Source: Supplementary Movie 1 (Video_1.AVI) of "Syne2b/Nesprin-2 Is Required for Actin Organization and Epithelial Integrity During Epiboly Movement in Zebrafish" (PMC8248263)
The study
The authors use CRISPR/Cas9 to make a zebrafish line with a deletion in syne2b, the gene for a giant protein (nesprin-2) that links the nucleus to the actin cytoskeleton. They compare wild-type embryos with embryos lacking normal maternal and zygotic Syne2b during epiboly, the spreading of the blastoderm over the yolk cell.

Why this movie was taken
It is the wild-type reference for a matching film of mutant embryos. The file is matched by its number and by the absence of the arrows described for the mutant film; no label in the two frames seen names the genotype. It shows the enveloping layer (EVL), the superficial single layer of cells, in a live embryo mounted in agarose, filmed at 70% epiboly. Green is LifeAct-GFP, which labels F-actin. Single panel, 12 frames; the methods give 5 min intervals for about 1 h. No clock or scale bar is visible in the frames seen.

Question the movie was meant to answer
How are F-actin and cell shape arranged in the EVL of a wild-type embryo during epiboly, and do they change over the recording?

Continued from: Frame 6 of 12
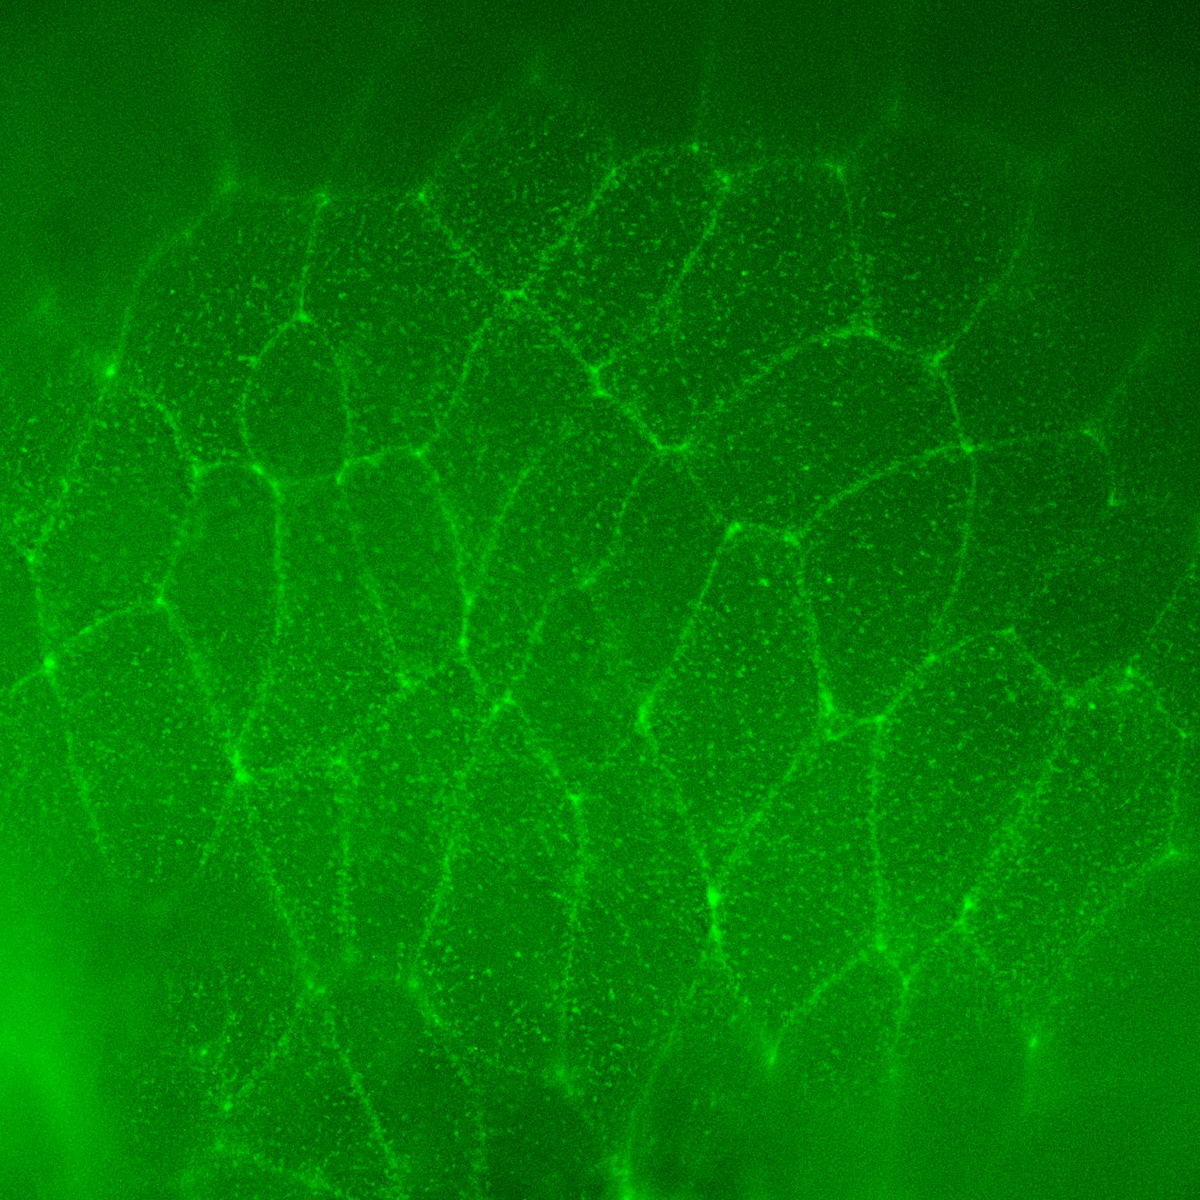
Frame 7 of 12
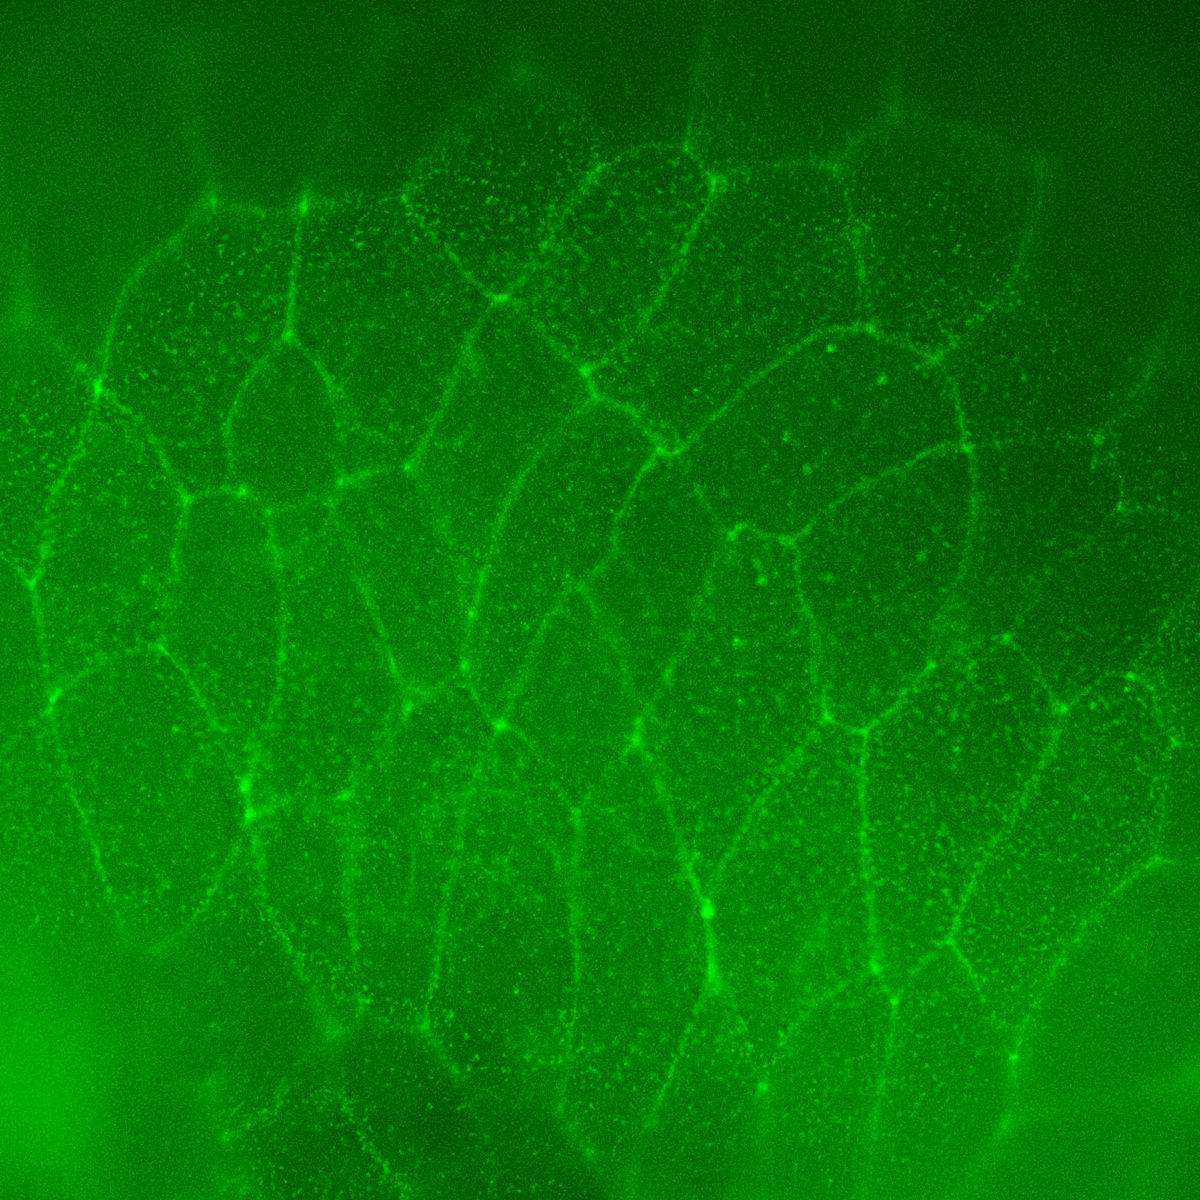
The EVL carries on exchanging neighbours as it is towed, which lets cells gain contacts along the animal-vegetal axis without opening the epithelium. The new F-actin-rich contact beside the central file grows by roughly half, its vegetal end moving more than its animal end. The junction leading into it from above does not lengthen, so general stretching alone does not explain the growth.

A second site is growing on the flank that has been sliding vegetally. There, a contact that lay across the sheet in frame 1 had shortened and swung round; its two bright ends now separate along the animal-vegetal axis by about half as much again. At a third, the vertex above the central marginal cell, where two vertices merged early on, draws out into two F-actin lobes along the same axis. Actomyosin and pull from the margin probably both help open these contacts, and the bright F-actin may reinforce the loaded ends.

Farther across, a short transverse junction shrinks by about a quarter, and both flanks still converge while moving vegetally. The highest vertices on the opposite flank scarcely move. The EVL remains continuous, but its margin is now out of view.

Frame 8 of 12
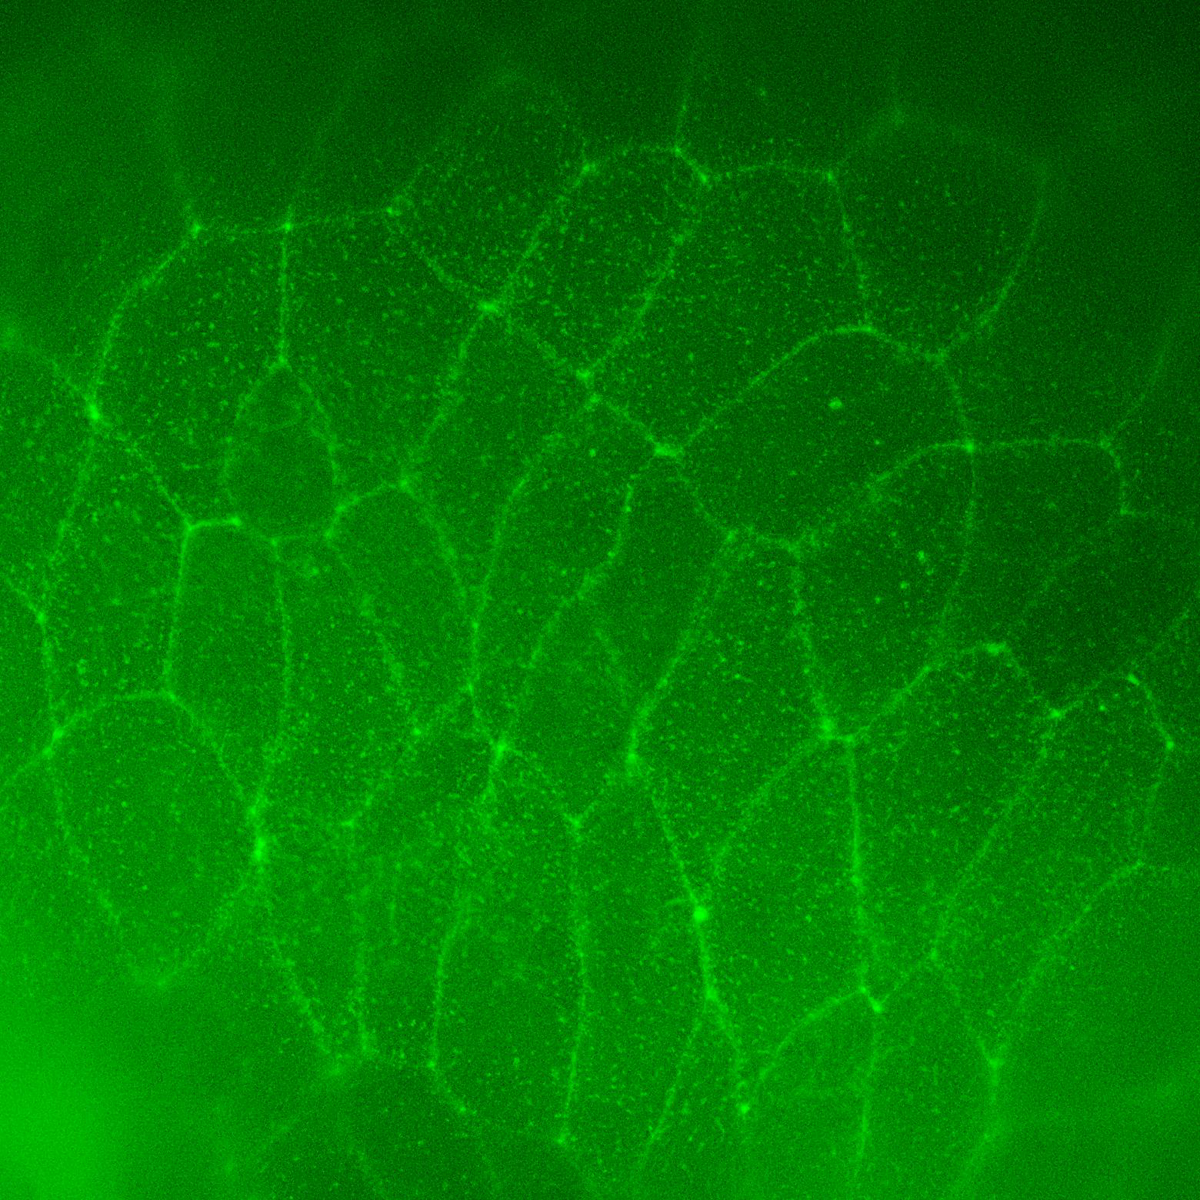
The EVL now seems to run neighbour exchange at different stages across the sheet, letting it narrow while being towed without opening gaps. On the flank opposite the sliding one, the short transverse junction that was shrinking loses roughly another third. Its ends nearly meet beside a bright F-actin spot, so actomyosin is probably closing it toward a four-cell vertex, the first half of an exchange. No new contact has opened there yet.

Other sites are in the second, growing phase. The young contact on the sliding flank lengthens by about half, its bright ends separating further along the animal-vegetal axis. The older one beside the central file also keeps growing, its vegetal F-actin spot moving away while its animal end hardly shifts; that lower end was diffuse a frame earlier, so the exact gain is uncertain. Above the central marginal cell, the drawn-out vertex stays stretched along the same axis.

The lower central cells stretch another 5–8%, while lower vertices on both flanks converge. Upper vertices on the sliding flank drift outward and vegetally, so rotation still contributes.

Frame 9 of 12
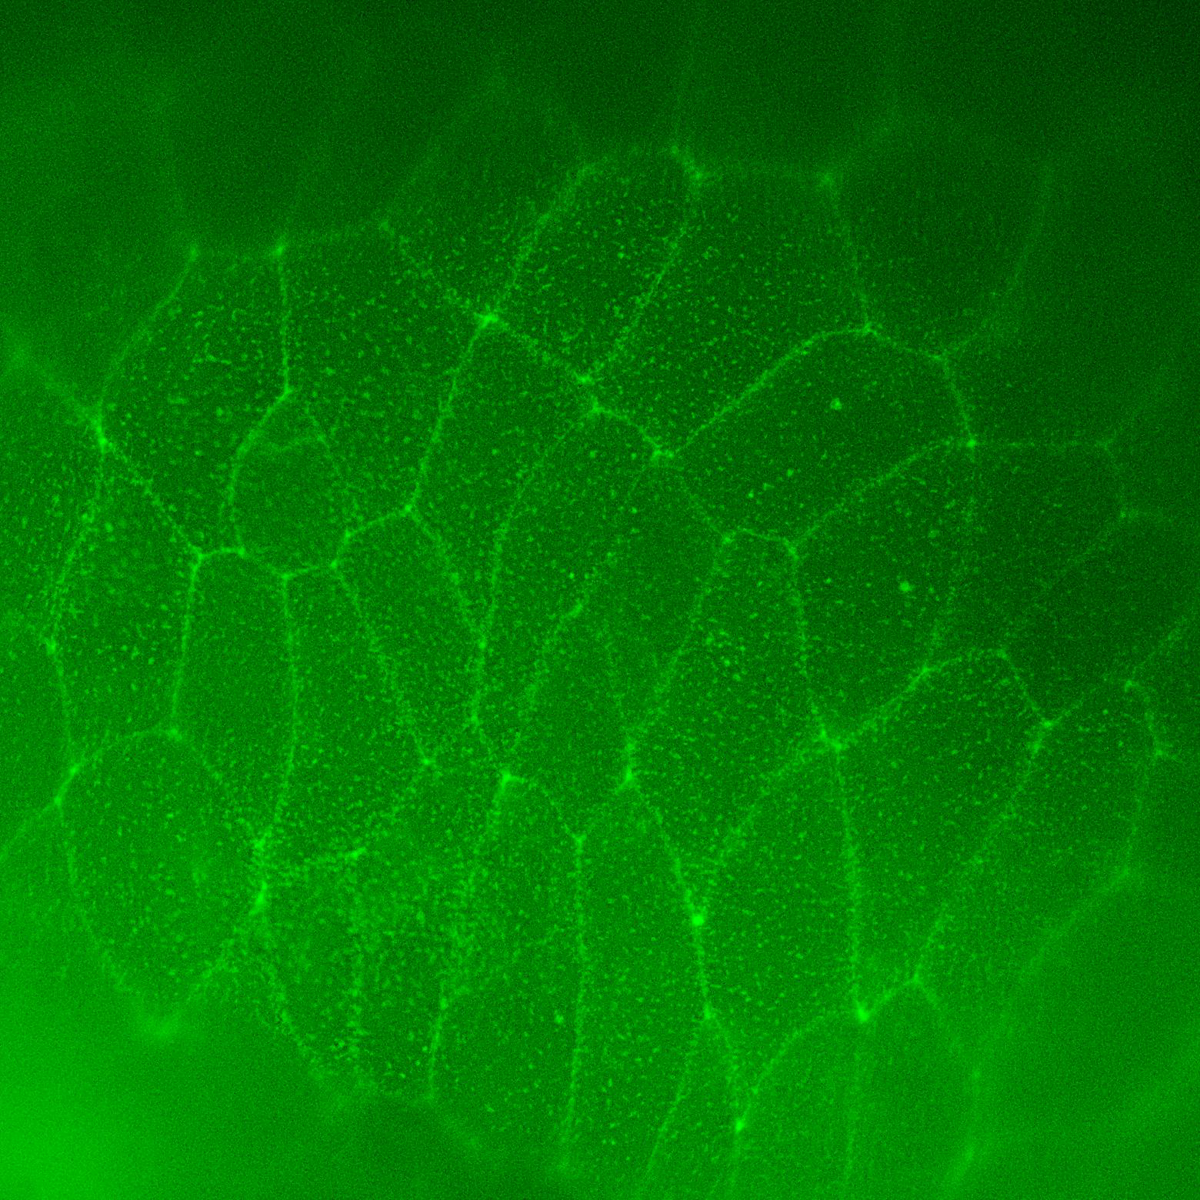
The EVL brings the shrinking junction on the flank opposite the sliding side almost to the midpoint of neighbour exchange. Its two ends have closed by about another third into touching F-actin lobes where four junctions nearly meet, and no new contact has opened from them. Actomyosin probably drives this collapse; whether the point will resolve along the pull or reopen the old way is undecided.

On the sliding flank, the young contact keeps growing, by about 30%, because its vegetal end outruns its animal end. Farther out there, a second short, F-actin-rich contact also lengthens clearly along an oblique axis, so towing may be extending several contacts at once. The older one beside the central file gains nearly a fifth. Above the central marginal cell, the merged vertex has now clearly opened into two bright ends, giving the cells on either side an axial contact where a transverse edge closed in the first interval.

Vegetal displacement still falls from the sliding flank to the nearly still upper opposite flank, so rotation contributes, but lower vertices on both flanks also converge. The sheet shows no gap.

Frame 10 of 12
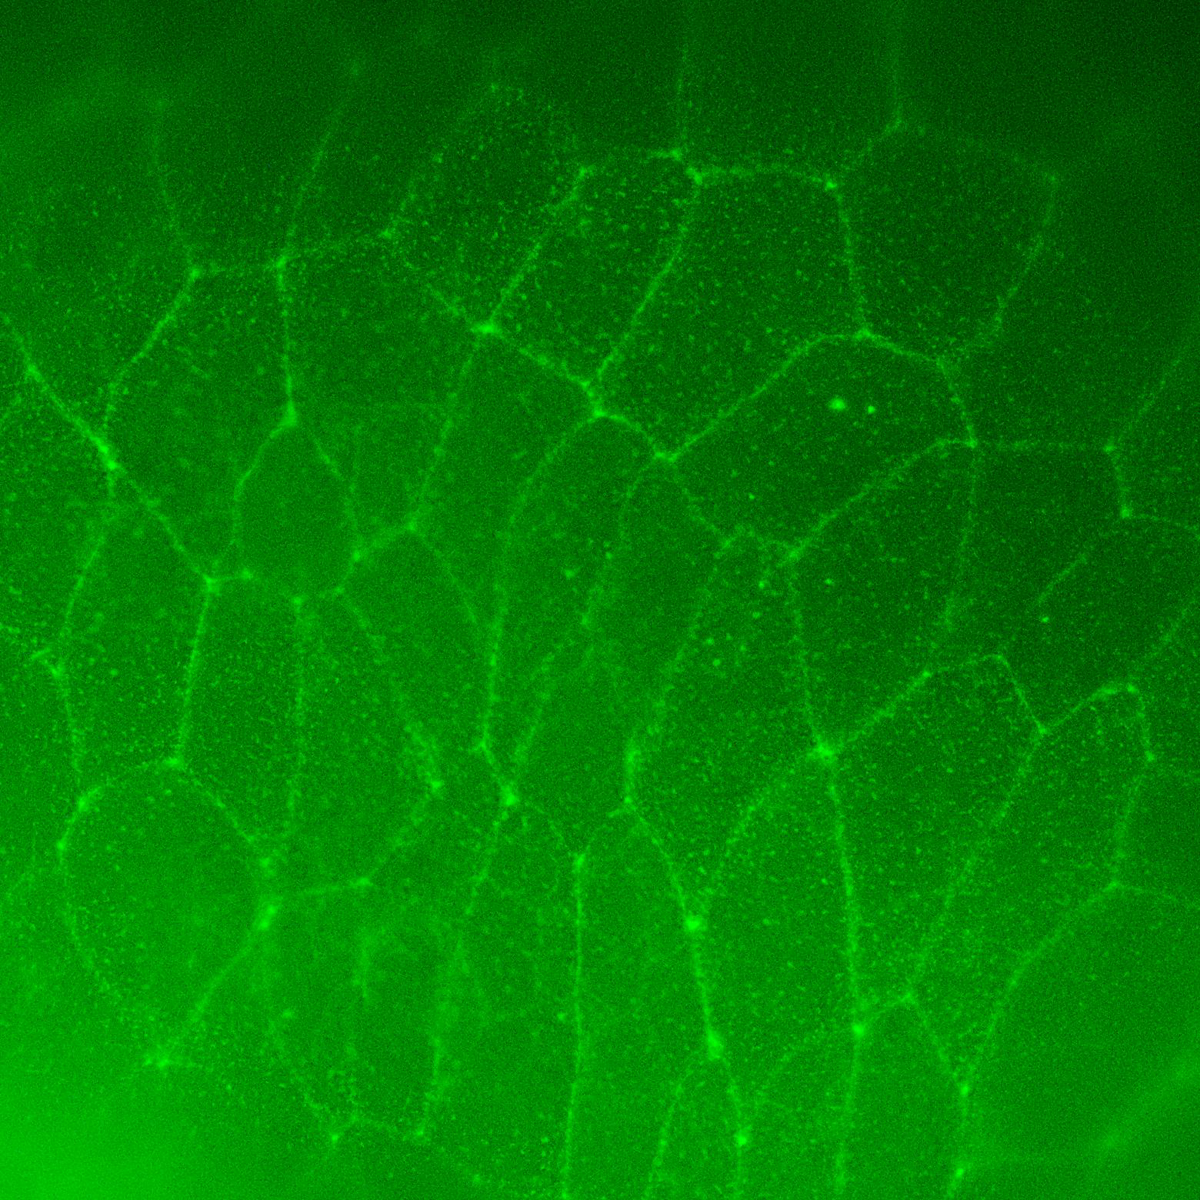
The EVL keeps elongating by opening selected contacts, but each exchange site moves at its own pace, as expected if local actomyosin and adhesion gate the shared vegetal pull. The older contact beside the central file gains about a quarter. Its vegetal end moves far more than its animal end, while the junction below shortens, so general stretching is not the whole cause. The axial contact newly opened above the central marginal cell grows faster still, by nearly half.

On the sliding flank, the young contact slows to about a tenth with both ends still bright, whereas the oblique one farther out lengthens by about 40%. On the opposite flank, the two touching lobes fuse into one bright F-actin spot where four junctions meet, completing the collapse; no new contact opens from it, so collapse and reopening look like separate steps.

Lower vertices on both flanks still move vegetally and converge, while the upper opposite flank barely moves. The visible sheet stays continuous. Puncta fade centrally, but the changed focus means this is not evidence of F-actin loss.

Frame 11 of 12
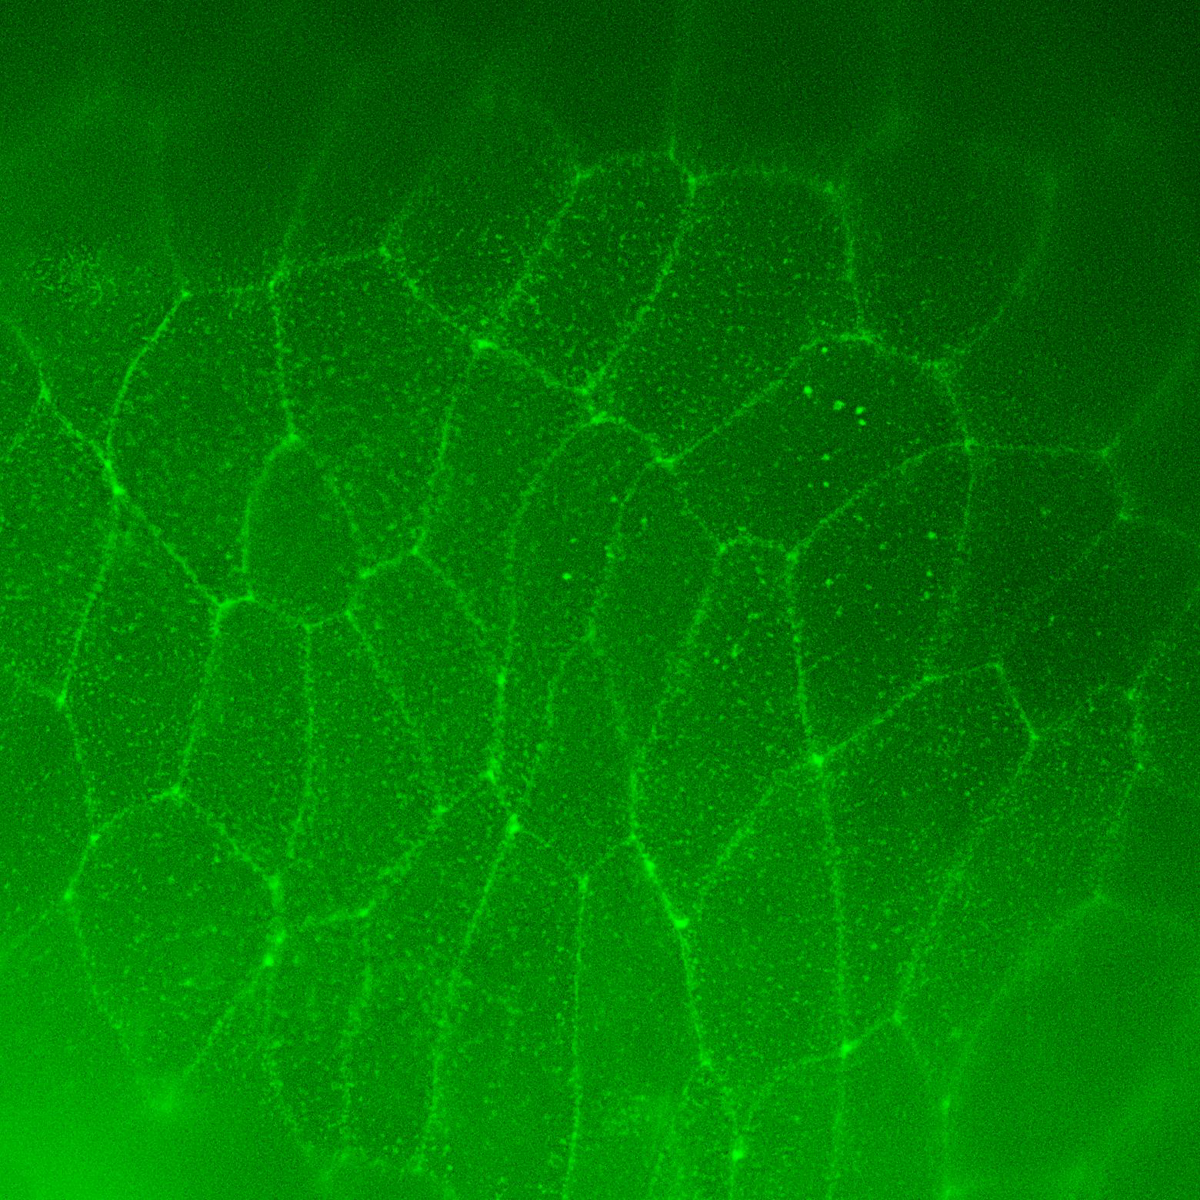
The EVL seems to resolve a crowded vertex in steps, each adding a contact along the direction of pull. On the sliding flank, the drawn-out F-actin spot at the young contact's vegetal end separates into two, with different junctions entering each; the span of the whole complex grows by about a quarter, mostly through this split. Sharper focus may exaggerate it, but those junctions' meeting points also lie farther apart.

The older contact beside the central file gains nearly a fifth, almost entirely at its vegetal end. The junction leading into it from above shortens by more than a quarter as its upper vertex slides vegetally and its lower one barely does. That sliding vertex is the vegetal end of the axial contact above the central marginal cell, which grows by about 40%, so one exchange lengthens its new contact while the junction linking it to the next one shortens. Uniform stretching cannot explain this; local actomyosin contraction or shear from the faster-moving flank probably contributes.

The outer oblique contact keeps lengthening, by about a third, and the opposite flank's four-cell vertex remains bright and unresolved, perhaps held by balanced tensions. Lower vertices on both flanks still converge, and the visible sheet stays intact.

